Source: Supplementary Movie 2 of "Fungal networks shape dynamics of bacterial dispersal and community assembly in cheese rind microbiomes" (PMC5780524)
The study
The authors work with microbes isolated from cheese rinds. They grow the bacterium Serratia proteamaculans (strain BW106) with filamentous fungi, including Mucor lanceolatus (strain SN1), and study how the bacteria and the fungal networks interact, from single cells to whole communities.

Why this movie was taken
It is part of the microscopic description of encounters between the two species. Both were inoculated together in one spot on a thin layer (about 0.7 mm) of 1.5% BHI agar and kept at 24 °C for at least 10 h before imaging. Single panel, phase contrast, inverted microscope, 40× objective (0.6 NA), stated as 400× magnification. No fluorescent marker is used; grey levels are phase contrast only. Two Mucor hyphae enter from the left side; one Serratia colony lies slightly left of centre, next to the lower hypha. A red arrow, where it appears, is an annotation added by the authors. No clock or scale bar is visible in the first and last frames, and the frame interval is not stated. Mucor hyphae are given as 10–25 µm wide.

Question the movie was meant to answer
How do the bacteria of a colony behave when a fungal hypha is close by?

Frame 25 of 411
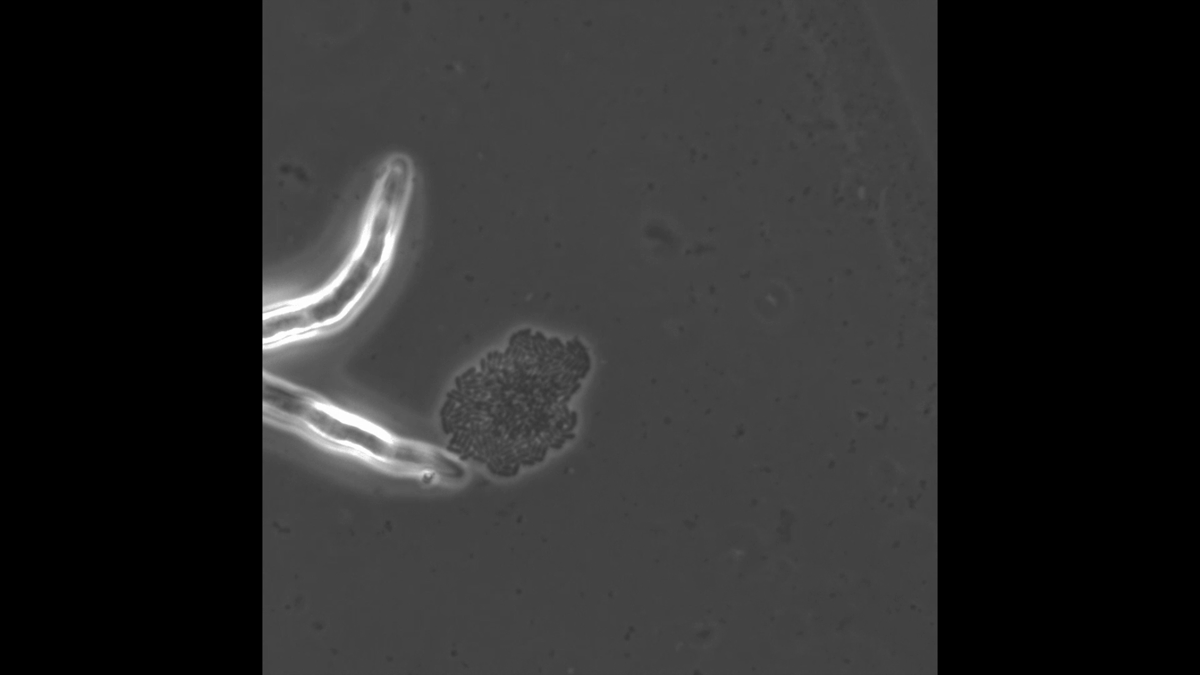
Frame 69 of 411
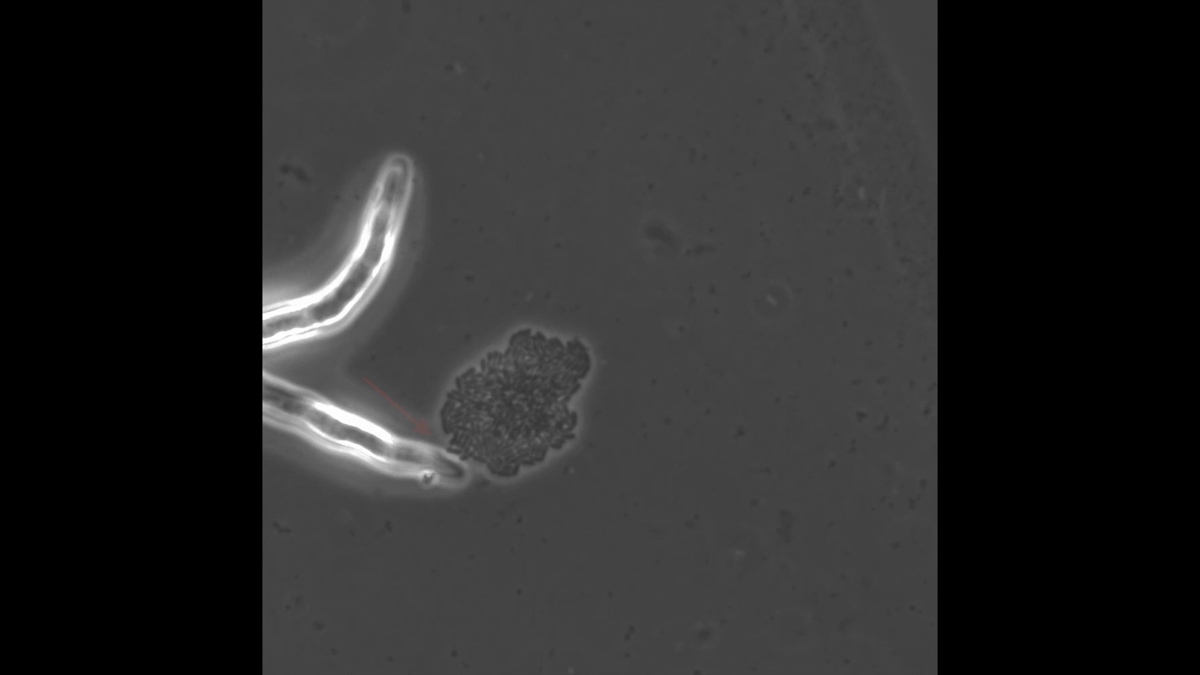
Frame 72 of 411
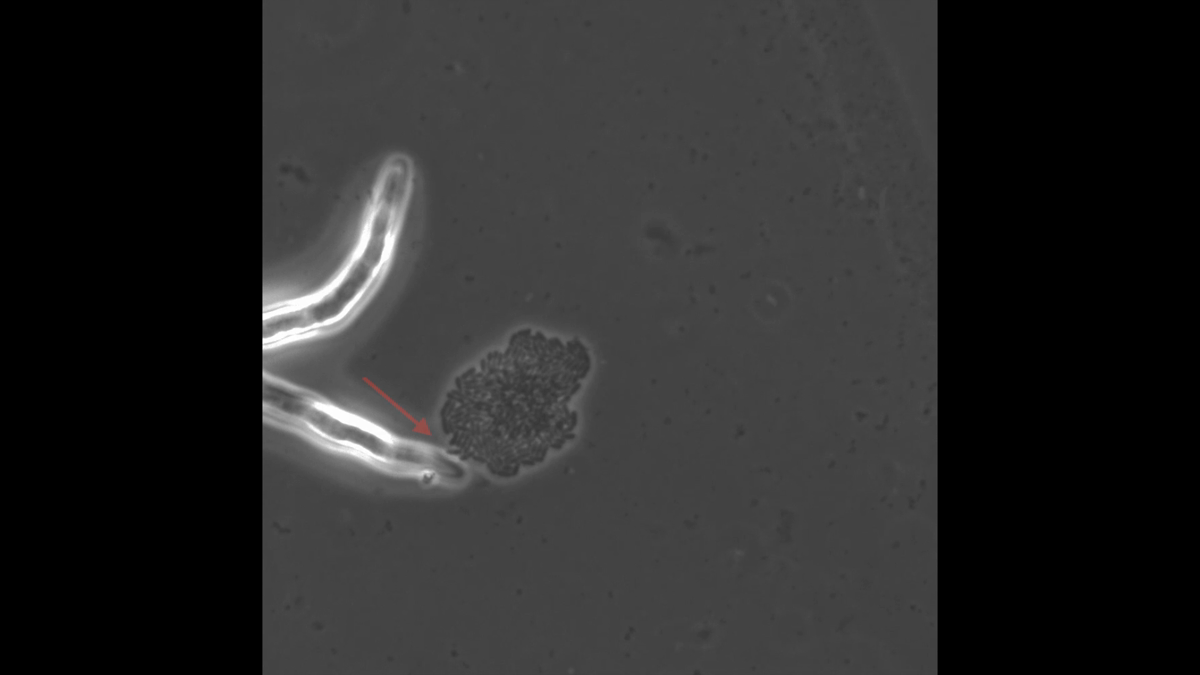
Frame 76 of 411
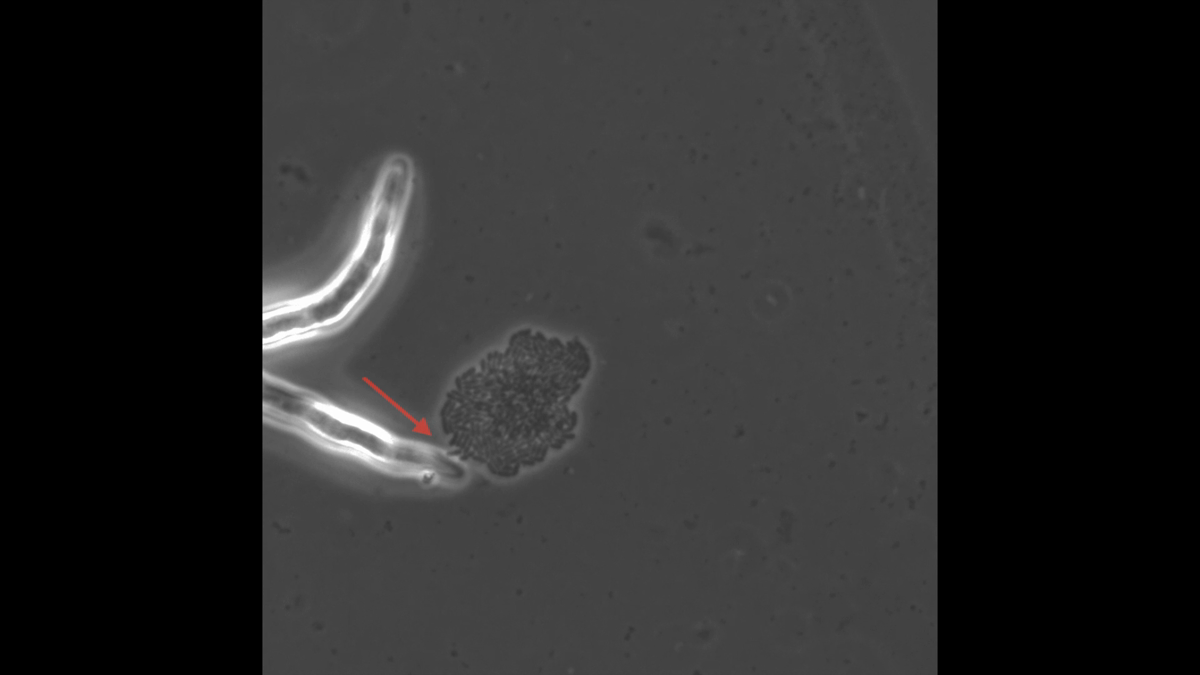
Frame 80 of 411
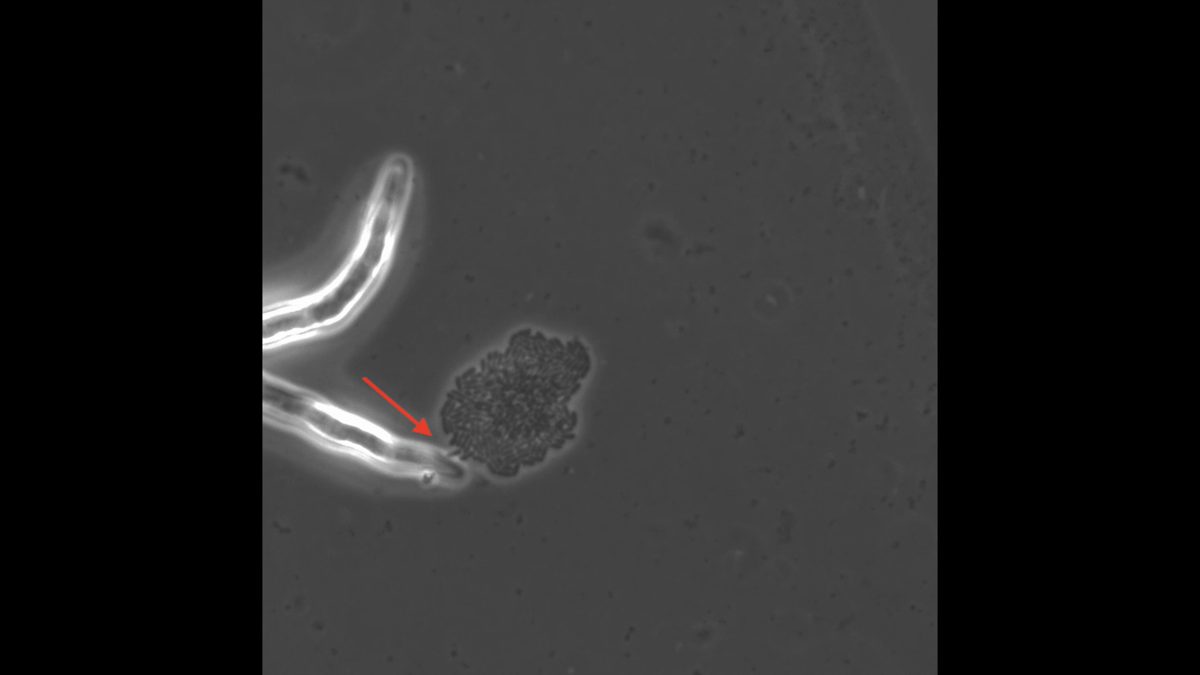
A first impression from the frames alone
One edge rod leaves by creep, hinged swing, pause and sudden release. Seen: the corner rod turns a few degrees up to about frame 69, swings to about 40 degrees by frame 80 while hinged at its colony end, pauses near 83, then between 98 and 99 comes free and lies on the fungal tip. Its neighbours keep their bearings and the Mucor tip does not advance. Known: thin films on firm agar can pin cells by surface tension, and liquid on hyphae can carry motile bacteria. Inference: the stepwise course looks like one pole yielding gradually (film, matrix or neighbour contact) under a steady torque, not like a cell that simply swims off. Exit onto a hypha is expected from the study question; the load, pause and failure sequence is the less described part. Flagellar thrust and capillary pull both remain possible.

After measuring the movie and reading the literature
One colony-edge bacterium pivots, slips, then snaps free
In the one departure filmed, a bacterium at the edge of a resting colony turned slowly, then faster, about its colony end toward a fungal thread, slipped slightly, flipped free within one movie frame and then moved back and forth along the fungus.

What cannot be tested comes first: these movies hold one departure (1 of 1 cell, 1 of 3 movies), no mutant and no visible film edge, so its cause stays open.

The authors use this movie to show one 'pioneer' Serratia leaving a resting colony for a Mucor hypha. The first reader claimed that the exit is staged rather than a simple swim-off. For this cell the pixels agree. With the empty scene after departure as background, the rod creeps from -21° to -14° over frames 12-64, swings to +16° by 79, slows, and reaches +27° at 95. It then slips about 1 px toward the hypha as its angle falls, and between frames 98 and 99 flips to -18°. Frame 98 repeats 97, so the flip takes one source interval. Until frame 95 the fungus-side pole moves 9.7 px and the colony-side pole 2.1 px. A second fit keeps the order but gives angles up to 14° higher, places the slow phase at 85-93, and has the colony-side pole moving about 4 px. The sequence is firm; the exact pause and the tightness of the hinge are not.

It is not an artefact. Colony and hypha drift 0.1 px or less, registered neighbours rotate about 3° or less except the touching rod (up to 4°), and the test recovers an imposed 10° turn. Frame 99 is ordinary elsewhere in the image. The fungal tip advances about 1.2 px over the movie, but its 0.4 px before release is within control noise.

After release the rod runs back along the hypha, returns to the tip and leaves. Yet its first eight frames are no faster than the swing, and steps above 1 px begin at frame 108. The movie therefore does not show when swimming starts. I favour capture of the free pole by the hyphal film while the other is held, then failure of that hold, at about even odds. A stuck but thrusting cell is a close rival. 'Load' and 'yield' are inference.

The paper reports the separation and the rapid switch and shows this contact in Supplementary Fig. 4a. I did not find the stages in the text or figures viewed. The nearest other papers opened concern pinning in thin films and Caulobacter daughters moving before separation; swarmers stalled by liquid depletion were seen in abstract only. What is left as new is a measured course for one cell. Many contacts filmed with non-flagellated and paralysed cells would decide: capillary pull should swing those too.

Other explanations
- Flagellar thrust or torque from an already active cell with one pole stuck (35%). FOR: the cell reverses along the hypha once free; flagella are essential for dispersal. AGAINST: no visible wobble before release, but steady slow turning does not exclude it. Not separable here.
- Growth pressure or a neighbour pushing it out (8%). FOR: the touching tooth rod turned 2-4°. AGAINST: that came after the fast swing began and other registered neighbours are nearly still; growth is negligible in seconds (inference, if playback is near real time).
- Direct push by the tip (5%). AGAINST: tip movement by frame 90 is at most about 0.4 px, the pole moved about 10 px, and toward the hypha.
- Late separation of a newly divided daughter (2%). No constriction seen, but resolution is limited.
- Focus, drift, codec or splice artefact (under 1%): checks.

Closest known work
Nearest paper opened: PMC5780524 (source, passages): same cell and same exit, described as one rapid switch. Left as new: the order and amplitude of the stages in this one cell.
- PMC4725831 (opened, passages): thin films on porous ceramic immobilise swimmers through viscous and capillary pinning forces. Same: pinning. Differs: no colony edge, hypha or hinged release in those passages.
- PMC9568603 (opened, passages): Caulobacter daughters rotate about 10 s while still joined, then separate; pilus hold and release. Same: retained pole then release. Differs: division site, spinning, no film.
- PMC11623706 (abstract opening only): isolated swarmers temporarily immobile through local liquid depletion; probably the nearest physics, not checked in full.
- PMC12632270 (abstract opening only): migration without propulsion.
- PMC13637486 (abstract opening; keyword search of the text had no match).

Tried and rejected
- Drift, focus, codec period, repeated frames and splice at frame 99: none explains the event.
- First tracker lost the rod at frame 76 and two control starts merged; discarded.
- v1/v2 fixed-box controls hit search limits; replaced by patch registration. The fixed-box rod fit is kept as a second, partly disagreeing measure.
- Visible wetting front: looked for, not found.
- Tip advance as a cause: not above control noise before release.
- 'Swimming starts exactly at release': dropped, since frames 100-107 are as slow as the swing.
- Second example: none in Movie 3; Movie 1 unsuitable.
- Speeds in seconds: not claimed; acquisition rate not found.

